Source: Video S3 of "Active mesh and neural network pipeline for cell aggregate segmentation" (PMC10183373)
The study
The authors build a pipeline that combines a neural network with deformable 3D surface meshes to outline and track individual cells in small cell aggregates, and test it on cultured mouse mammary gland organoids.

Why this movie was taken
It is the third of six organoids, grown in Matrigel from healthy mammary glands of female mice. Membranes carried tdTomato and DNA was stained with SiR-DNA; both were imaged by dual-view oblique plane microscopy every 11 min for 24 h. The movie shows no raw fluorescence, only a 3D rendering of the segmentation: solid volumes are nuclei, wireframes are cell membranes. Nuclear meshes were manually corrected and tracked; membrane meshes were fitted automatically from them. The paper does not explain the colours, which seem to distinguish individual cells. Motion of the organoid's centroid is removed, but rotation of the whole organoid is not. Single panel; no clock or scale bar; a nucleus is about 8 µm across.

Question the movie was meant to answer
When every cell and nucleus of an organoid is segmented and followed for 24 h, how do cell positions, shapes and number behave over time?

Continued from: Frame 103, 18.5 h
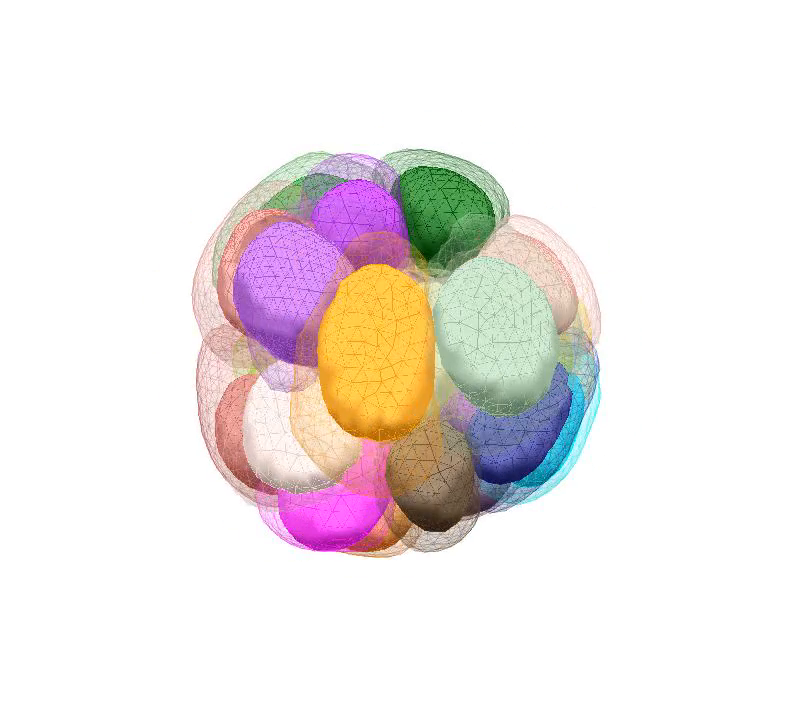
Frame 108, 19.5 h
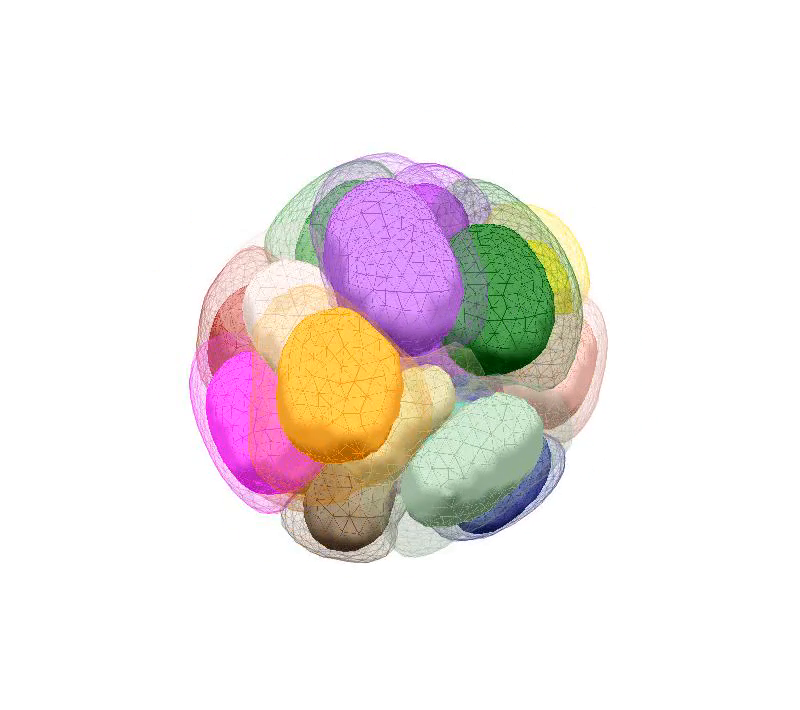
The organoid keeps its clockwise swing, with a downward roll early on. Its outer cells move together: those at the lower margin climb the left flank, the upper right cell descends and the cyan-tracked cell on the right goes behind. Their paths span roughly 20–65° in an hour, so shared rotation still carries local slippage. The front cell first drops with its right neighbour, then rises again after 19.1 h, so the axis shifts.

The closed front gap reopens. The front cell and its right neighbour move apart, exposing a smaller nucleus by 19.3 h, which the front cell partly covers by 19.5 h, when it looks long and bent. It is probably the cell covered at 18.5 h; if so, its inward squeeze was reversible rather than a lasting exchange. Junctions probably loosen and re-form as cortical tension changes. The right neighbour's nucleus becomes narrow and curved, through compression, its turn toward the margin or both. No division is evident.

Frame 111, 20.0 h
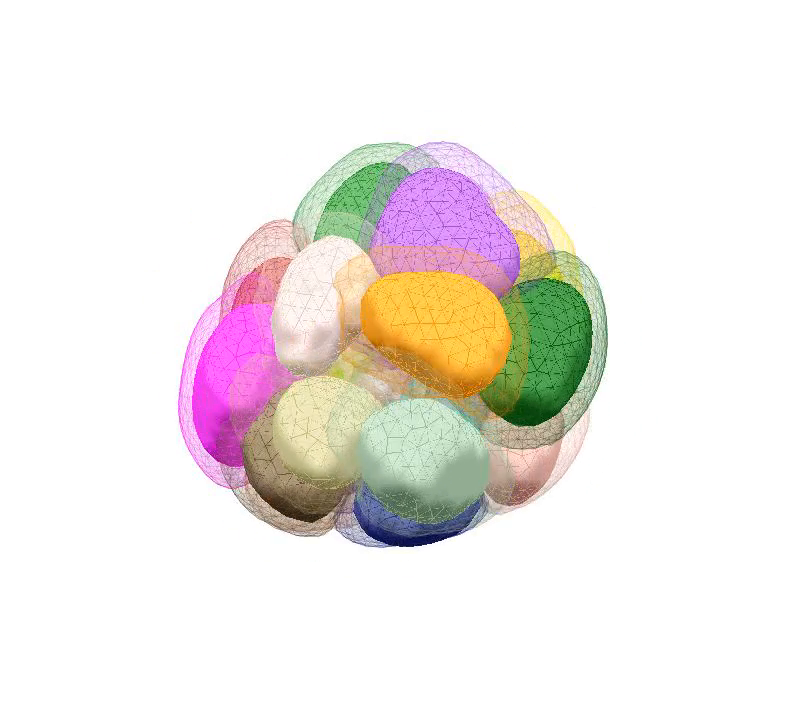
The organoid keeps turning clockwise as a unit, but the front cell now crosses its neighbours. Most outer cells swing about 15–30° in half an hour, whereas the front cell moves more than one nuclear width up and right. It pulls away from the left-flank cell and comes alongside the cell on the right flank. Because its neighbours keep their order around the rim, sliding is likelier than tilting alone, probably by protrusion, actomyosin contraction and junction remodelling. Its nucleus is rounded at 19.6 h, then elongated along the path by 19.8 h, so it may be stretched or squeezed in passing, though viewing angle contributes.

The cell it covered is exposed and its nucleus changes from narrow and bent to rounded, strengthening the view that its inward squeeze was reversible. The opened gap shows overlapping membranes and bits of deeper nuclei but no large central nucleus, which weakens the earlier argument against a lumen without demonstrating one. No division is evident.

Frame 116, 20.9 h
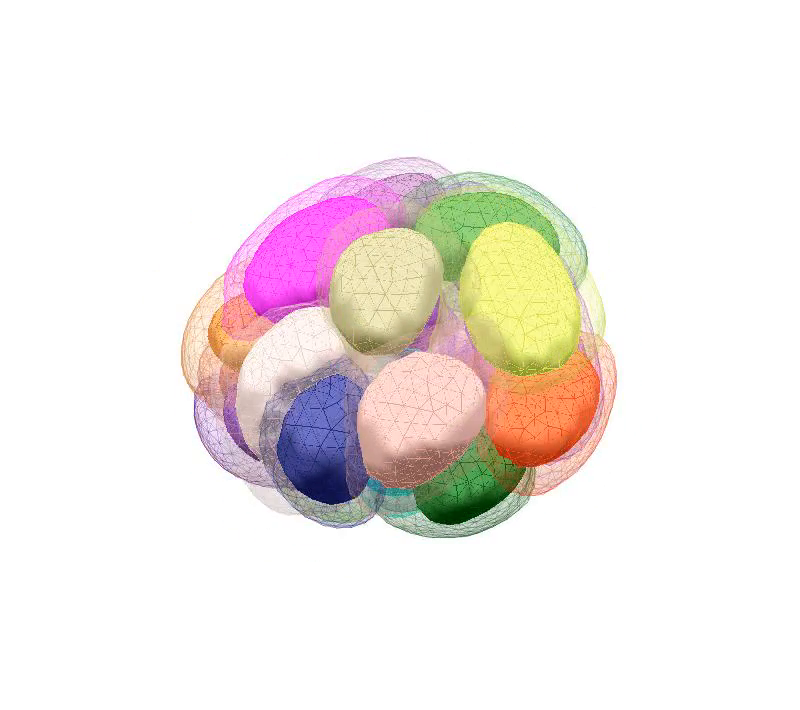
The organoid keeps turning clockwise while its front face now rolls upward. Outer cells move about 45–65° in 0.9 h: the left-flank cell climbs, the top cell passes to the right, the right-flank cell sinks to the lower margin, and another cell passes from the lower right around the bottom to the front. Because most cells share this motion, coordinated matrix traction probably drives it.

Local covering continues. The cell re-exposed earlier and its right-hand neighbour climb together and meet by 20.5 h over a third, upper-left cell, which they largely hide; rolling explains part of this, slippage perhaps the rest.

A lower-left track ends by 20.2 h, but this is probably relabelling rather than division. The authors' rendering from another side shows one nucleus of the same size and place take over, and the second nucleus seen there was already tracked. Two front tracks also end, by 20.7 and 20.9 h, and similarly shaped nuclei appear just ahead on each path without clear daughter pairs. Relabelling fits these too, so divisions inferred only from new identities, such as that at 17.5 h, are less secure.

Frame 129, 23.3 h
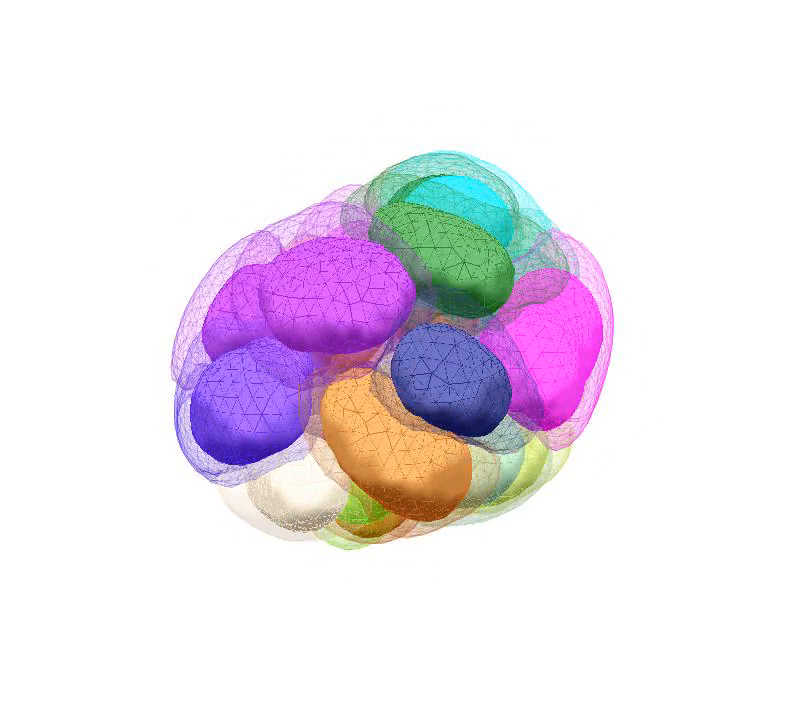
The organoid switches its rolling direction while one cell changes places with its neighbour. Until 22.2 h most cells sweep rightward across the front: the left-flank cell reaches the front, roughly 45°, and the pink-tracked cell passes toward the back. Cells at the top then descend and swing left, carrying the lime-tracked cell under the lower margin by 23.3 h. Traction on the matrix probably realigns as a group.

Against that descent, the blue-tracked cell rises. It is partly covered by the orange-tracked cell at 22.5 h, is beside it at 22.9 h and overlaps it from above by 23.3 h. Opposed paths point to sliding, probably by junction remodelling, though tilt adds to it. The blue-tracked nucleus narrows in passing and then rounds, and the right-hand neighbour's nucleus is notched only at 22.5 h, so squeezing appears reversible.

The mauve-tracked cell is still large and in front at 22.4 h and vanishes by 22.5 h, as the orange-tracked cell advances over its place. Covering or relabelling fits as well as division, since no clear daughter pair appears.

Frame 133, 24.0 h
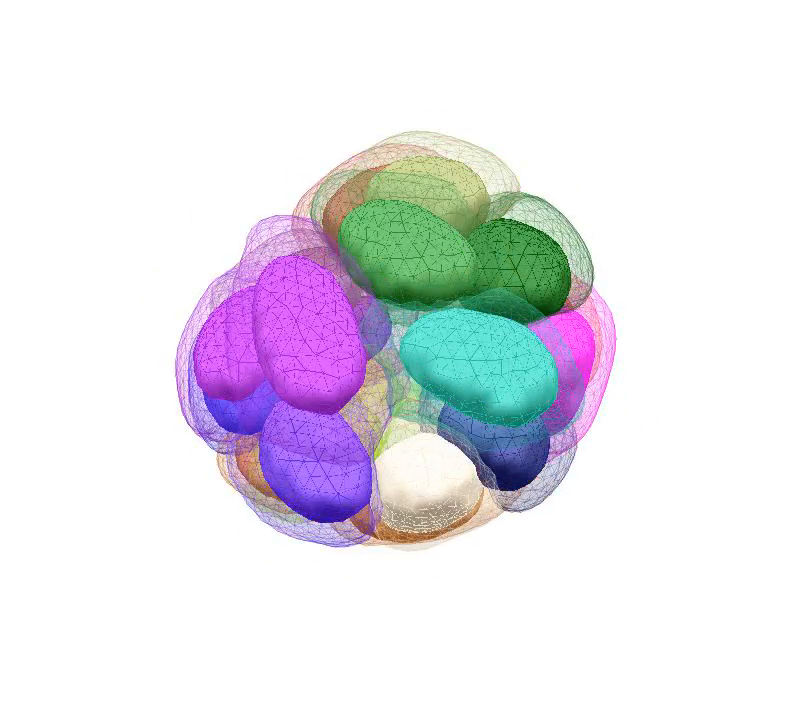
The organoid ends the movie still turning, with cells rolling down from the top while the lower-left cells circle anticlockwise. The left-flank and lower-margin cells travel roughly 40° in 0.7 h, and others emerge over the top. The cell that had risen at the front now descends and passes to the lower right, while the one it overlapped goes under the lower margin, so their opposed motion was temporary.

A cell at the top has possibly divided. Its track ends after 23.3 h, and by 23.5 h two new identities appear: one at its site, the other nearer the front. A third cell lies between them, so relabelling or emergence from cover remains possible.

From 23.8 h the left and right front cells part, exposing small parts of deeper nuclei. Junction remodelling under actomyosin tension probably permits this, but a gap between overlapping membranes does not establish a lumen. Over 24 h the organoid stays compact while its cells rotate, slide and sometimes divide.

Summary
The organoid is a compact epithelial cluster whose cells adhere, turn together, slide past one another and multiply. In other mammary acini, actomyosin-driven matrix traction powers the turning and E-cadherin junctions hold cells together; both probably act here. At 0 h, roughly ten crowded cells are visible from this side and about thirteen when the authors' rendering from another side is added. They turn anticlockwise by about a quarter in 2.5 h, then slide past one another; the cell that held the axis is displaced and returns to the front by about 5.5 h. A front cell rounds at 8.0 h and is replaced by two at 8.2 h, a second cell divides at the lower margin at 8.5 h, and several more divide between 9.8 and 11.8 h, when the cluster is wide and lobed. The turn is fast and clockwise by 13.1 h. Rotation then changes axis repeatedly: rolling by 14.9 h, anticlockwise turning by 16.0 h and clockwise again by 19.5 h. Between 17.6 and 20.0 h, a cell is covered by its neighbours and then re-exposed. At 24 h the organoid is rounder, about 15% wider than at the start and still moving.

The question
The movie answers this partly. Cell positions change continually through shared rotation plus local sliding, best seen at 0–2.5, 11.8–13.1 and 19.5–20.0 h. Some neighbour changes reverse, but one view cannot fully separate sliding from a tilting axis; the rendering that follows the solid rotation still shows cells shifting. Nuclei repeatedly narrow, bend and round up, though orientation contributes; membrane shapes were fitted automatically from nuclei, so they are weaker evidence. Cell number rises from about thirteen to roughly twenty, counting identities from both sides; this view alone shows about ten at 0 h and fourteen at 11.8 and 24 h. Division is best supported at 8.2, 8.5 and 11.5–11.6 h, where one cell is replaced by two adjacent ones. It is only possible at 13.1, 13.8 and 17.5 h. The change at 20.2 h looks like relabelling, and that at 23.5 h could be relabelling or cells emerging from behind.

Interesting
First, rotation reverses and changes axis in bouts. The cells may lack a stable shared polarity, or divisions may disturb it: the fast clockwise turn follows the burst of division. I am confident of the changes, not their cause. Fitting rigid rotation to the 3D tracks, aligning it with divisions, and blocking integrins or myosin would test this.

Second, a cell at the front is covered by 18.5 h and exposed again by 20.0 h between the same two neighbours, its nucleus changing from dented to rounded. Junctions may allow reversible inward squeezing. I am fairly confident of the covering, less so of true inward movement, because viewing angle contributes. Radial position, contact area and nuclear volume in 3D, with labelled E-cadherin and myosin, would test it.

Third, the daughters born at 8.5 h and on the right flank at 11.6 h lie side by side at the matrix surface, while the 8.2 h pair starts one over the other and is side by side by 8.7 h. Surface-parallel placement could enlarge an outer layer while preserving matrix contact. In mammary epithelial cells, Annexin A1 acts with LGN to orient the spindle (PMC9834401). I am fairly sure of these divisions, but so few show no rule. Spindle imaging across many divisions and LGN depletion would test it.

